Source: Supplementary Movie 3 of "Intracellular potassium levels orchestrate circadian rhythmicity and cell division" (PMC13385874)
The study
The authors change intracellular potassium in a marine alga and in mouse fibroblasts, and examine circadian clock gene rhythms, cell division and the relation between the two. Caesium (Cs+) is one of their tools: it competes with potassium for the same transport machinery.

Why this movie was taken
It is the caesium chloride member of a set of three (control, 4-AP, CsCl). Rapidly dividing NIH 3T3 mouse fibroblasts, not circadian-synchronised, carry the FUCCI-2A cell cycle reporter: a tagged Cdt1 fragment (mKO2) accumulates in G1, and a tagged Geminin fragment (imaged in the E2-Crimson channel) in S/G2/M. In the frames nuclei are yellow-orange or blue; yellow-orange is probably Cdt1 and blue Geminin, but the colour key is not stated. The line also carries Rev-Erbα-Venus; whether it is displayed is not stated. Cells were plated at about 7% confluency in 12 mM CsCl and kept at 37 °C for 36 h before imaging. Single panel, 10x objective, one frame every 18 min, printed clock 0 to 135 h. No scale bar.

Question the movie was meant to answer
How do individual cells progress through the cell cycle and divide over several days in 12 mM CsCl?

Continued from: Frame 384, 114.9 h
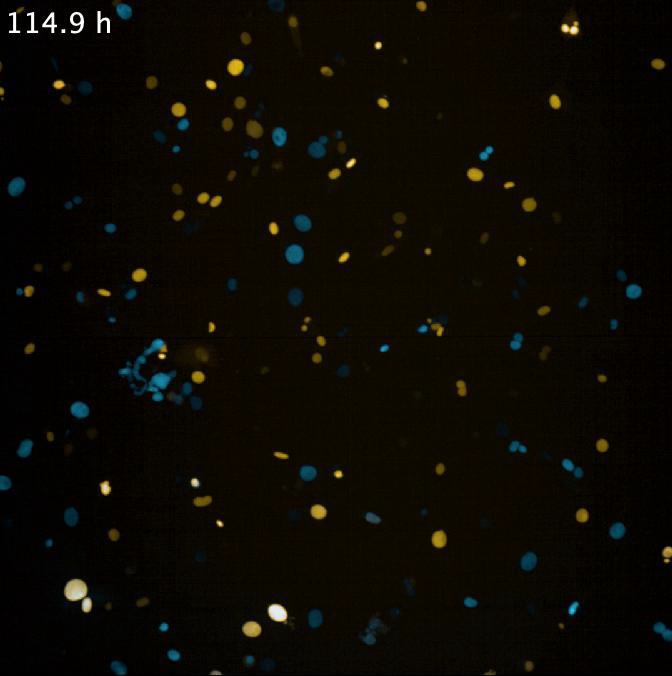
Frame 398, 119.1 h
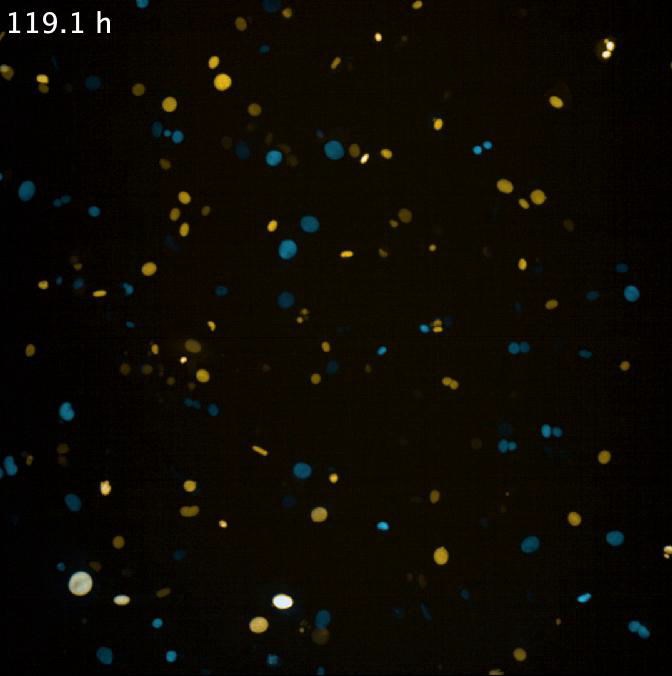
The giant left cell appears to have left mitosis without dividing its chromosomes cleanly. Its Geminin lobes bunch together at 115.5 h, fade sharply by 116.4 h and are almost gone at 117.0 h. Small, faint Cdt1 bodies appear in the same place by 117.6 h and are clearer, separate and rounded at 119.1 h. That order is what APC/C activation predicts: Geminin is destroyed, then Cdt1 builds up in G1. Several small, unequal bodies point to multiple nuclei after failed segregation, probably in one cell, though multipolar division into several daughters is possible without visible cell borders. Renewed Cdt1 accumulation makes blebbing death the weaker reading, and shows that mitotic failure need not stop a return to G1.

G1/S stays open too: a mixed nucleus at lower centre is clearly Geminin-positive by about 116.4 h. The large lower-left nucleus becomes paler but retains Cdt1, probably gaining Geminin before Cdt1 is cleared. Most other large Geminin nuclei stay whole.

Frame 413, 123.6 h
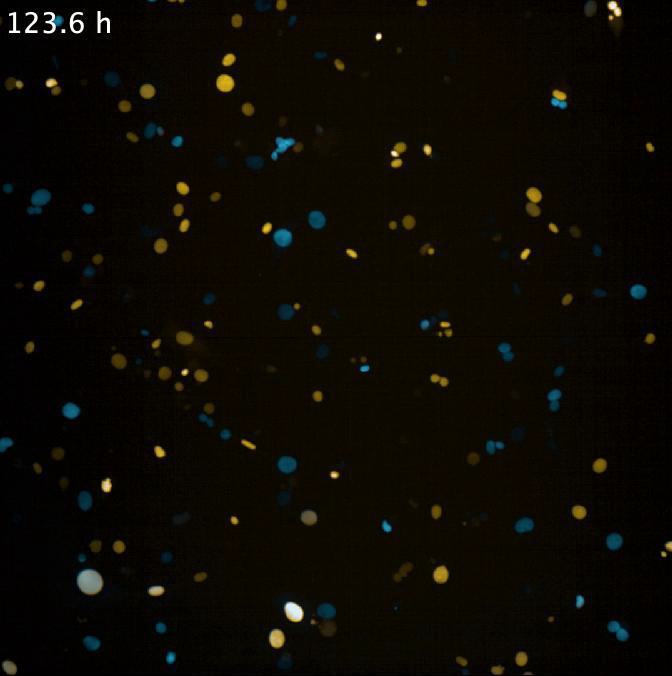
Mitotic exit stays disorderly, while Cdt1 clearance continues in large or lobed G1 nuclei. Two neighbouring upper-centre Geminin nuclei are whole at 120.0 h. The right one is lobed from 120.3 h, keeps Geminin in its pieces for about 2 h and fades without traceable daughters by about 123 h. The left one is compact and very bright at 121.5 h, re-spreads by 121.8 h, is lobed from 122.1 h and forms a bright branched cluster at 123.6 h. Brief rounding before the lobes appear points to entry into mitosis and faulty exit in the left cell; death is possible for both.

In the lower left, an elongated, two-lobed nucleus loses Cdt1 from about 122 h, leaving only faint signal by 123.6 h, probably at G1/S before Geminin accumulates. The lobes fade together, suggesting shared cytoplasm. The large pale nuclei nearby shift slowly toward Geminin.

Left of centre, small Cdt1 bodies, probably including the giant cell's products, enlarge, brighten and spread apart. That supports G1 re-entry and makes multipolar division into separate cells more plausible than before. In the upper right, two Geminin nuclei migrate as a unit, perhaps one binucleate cell.

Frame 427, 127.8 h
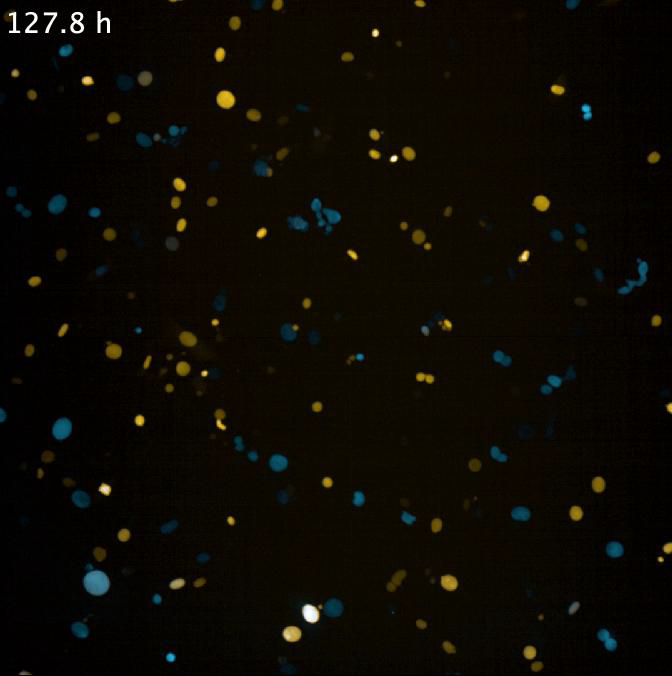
Large fibroblasts finish G1/S while several Geminin cells again reach a disordered late stage. The giant lower-left nucleus is now Geminin-dominant and whole after its long mixed phase, and a mixed lower-centre nucleus becomes Geminin-positive by about 126 h. The two-lobed lower-left nucleus that had lost Cdt1 now carries faint Geminin, supporting the earlier G1/S reading.

The upper-centre neighbours show how abrupt mitotic entry and exit are. The lower-left of the pair is whole at 123.6 h, compact and far brighter at 123.9 h, and already lobed at 124.2 h, so the rounded stage lasts well under an hour; yet its granular pieces remain Geminin-positive at 127.8 h. Its partner breaks up at about 127.5 h. Leaving mitosis quickly without a two-way split, with APC/C clearing Geminin only hours later, fits this best, although death is possible. The earlier branched cluster gathers and dims without a clean split, and a small Cdt1 body sits at its edge by 127.8 h.

A small upper-left cell is compact and bright at 126.3 h, budding by 126.6 h, lobed by 127.2 h and scattered and fading by 127.8 h, so fragmentation is not confined to giant nuclei.

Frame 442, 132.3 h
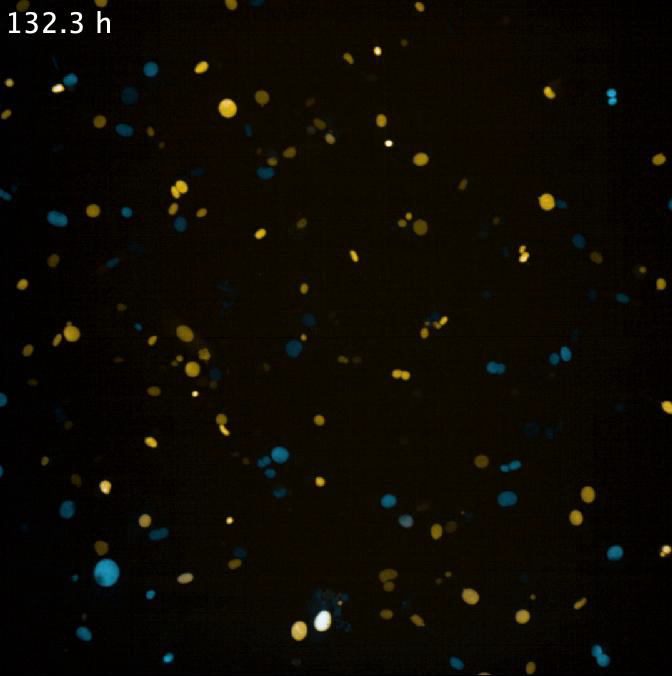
Geminin clearance follows nuclear break-up again in several fibroblasts, with very variable delay, and Cdt1 sometimes returns in the same place. The large oval nucleus at the left is whole at 130.5 h, a granular, lobed mass at 130.8 h and nearly gone by 132.3 h, with a small Cdt1 body beside it from about 131.7 h. The upper-centre neighbours clear by about 130 h: the later one roughly 2 to 2.5 h after breaking up, its partner about 4.5 to 5 h after. A Cdt1 body appears among the fading pieces from 128.1 h and a second by 129.9 h, so APC/C activation and G1 re-entry fit better than death, though their parentage is not certain. At lower centre, a large Geminin nucleus stretches at 129.3 h, scatters by 129.9 h and keeps faint pieces 2 h later.

The branched cluster near the right edge holds Geminin until about 129 h, then fades through a mixed stage, and a compact Cdt1 body occupies its place by 132.3 h. Failed mitosis with return to G1 is again the simplest reading.

The giant lower-left nucleus loses its residual Cdt1 and stays whole, while two mixed left-side nuclei become Geminin-positive: S-phase entry continues to the end of the movie.

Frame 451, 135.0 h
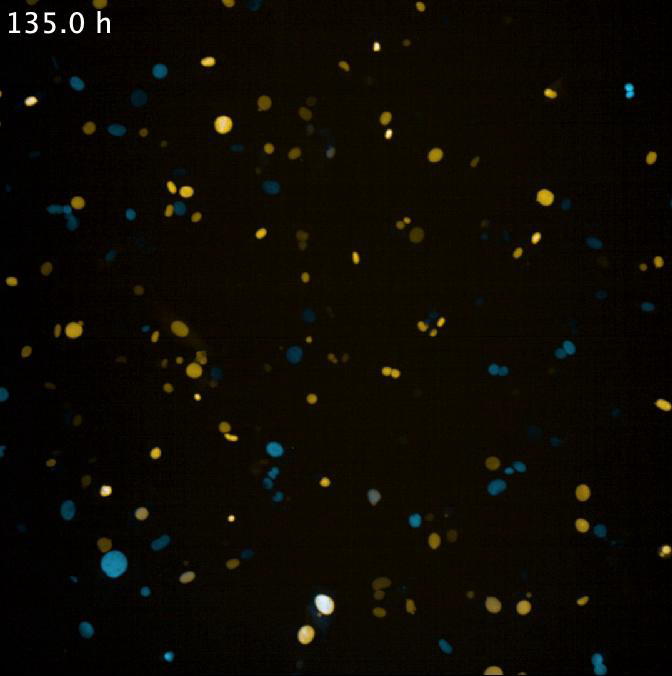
The last interval shows an enlarged fibroblast passing quickly from whole nucleus to disordered mitosis. A large Geminin nucleus on the left, below the upper-left corner group, is whole at 134.1 h, compact and much brighter at 134.4 h, and a branched, lobed, dimmer cluster by 134.7 h. Rounding followed by re-spreading without a clean two-way split matches the giant cell earlier and favours failed mitosis over death, though the movie ends before Geminin clears or Cdt1 returns. Near the lower right edge, another Geminin nucleus spreads at 132.6 h, breaks up by 133.5 h and has almost cleared by 134.4 h, with no visible daughters. The older pieces at lower centre fade, and the Cdt1 body beside the left-centre remnant persists.

G1/S remains open: an upper-centre Cdt1 nucleus becomes mixed, leaning toward Geminin. The giant lower-left nucleus stays whole in Geminin.

After 135 h in view, this field holds about as many nuclei as at the start, roughly 137 against 135, but about half are now enlarged, against 13% then. The untreated field of the set rose about tenfold by 90 h, with smaller nuclei, and then rested in G1. In 12 mM CsCl cells therefore still replicate but rarely multiply, and disordered mitotic exit probably accounts for much of that difference.

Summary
These fibroblasts report cell cycle position through timed protein destruction. Taking the probable marker assignment, Cdt1 marks G1 and is degraded at S-phase entry, and Geminin marks S/G2/M until APC/C clears it around mitotic exit. The untreated movie supports this: when crowded, nearly all its nuclei settle into the Cdt1 state, as contact-inhibited cells should. Under Cs+, about 72% of nuclei start in Cdt1, and many enter S phase from about 3 to 17 h, much as in the untreated field. Mitotic exit is faulty from the first hours: Geminin cells become compact, re-spread as chains of lobes by about 5 to 7 h, and keep Geminin in them for hours. Some then return to G1 as one irregular Cdt1 nucleus (28 to 34 h; 47 to 68 h) or several small ones (114 to 119 h). G1/S crossings and lobed exits continue to 135 h. Nuclear number barely changes, about 135 at the start, 160 near 60 h and 137 at the end, while the enlarged fraction rises from 13% to about half.

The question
The movie answers this clearly for the overall pattern. In 12 mM CsCl, individual cells leave G1, replicate and start mitosis, but those followed closely mostly do not split into two daughters. Lobed Geminin nuclei persist for about 1.5 to 6 h before clearing (5.7 to 9 h, 65.4 to 70 h, 94.8 to 100 h, 124.2 to 129 h), whereas untreated cells separate into two and clear Geminin in about one hour. The untreated field rises from about 160 to 1,670 nuclei by 90 h; the CsCl field does not grow. Timing is uneven: some cells keep one marker for 17 h or more, and one apparently stays compact for over 10 h before re-spreading (101.1 to 112.2 h). Some divisions, and some deaths, may have been missed. This is one field per condition, and individual cycle lengths were not measured.

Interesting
Cells can apparently resume the cycle after a failed mitosis. One lower-left cell goes from lobed Geminin chain to a single lobed Cdt1 nucleus (28.5 to 34.2 h), and an upper-centre cell contracts and regrows as a large Cdt1 nucleus (52 to 68 h). I am fairly confident in these two; several others are suggestive. Mitotic slippage, known to leave micronuclei and multinuclei after spindle poisons (PMC6274067), is the likeliest reading, with failed cytokinesis or multipolar division as alternatives. Live histone, tubulin and membrane markers would separate them.

Enlarged nuclei accumulate and still enter S phase (92, 106, 128 h). Genome doubling after failed mitosis would explain both, but Cs+-driven swelling or growth in a long cycle could contribute. The enlargement is clear, its cause uncertain; DNA-content imaging with cell volume measurements would test it.

Geminin often outlasts re-spreading of the cell by hours, although APC/C normally removes it during mitotic exit. Cells may leave mitosis before APC/C is fully active; a cyclin B reporter would show this.

A very bright lower-centre nucleus seems to carry both signals from 102.9 to 135.0 h. Signal overlap is a simple explanation, because resting untreated nuclei in the lower part of the field also look more mixed than elsewhere. Confidence in a biological cause is low.

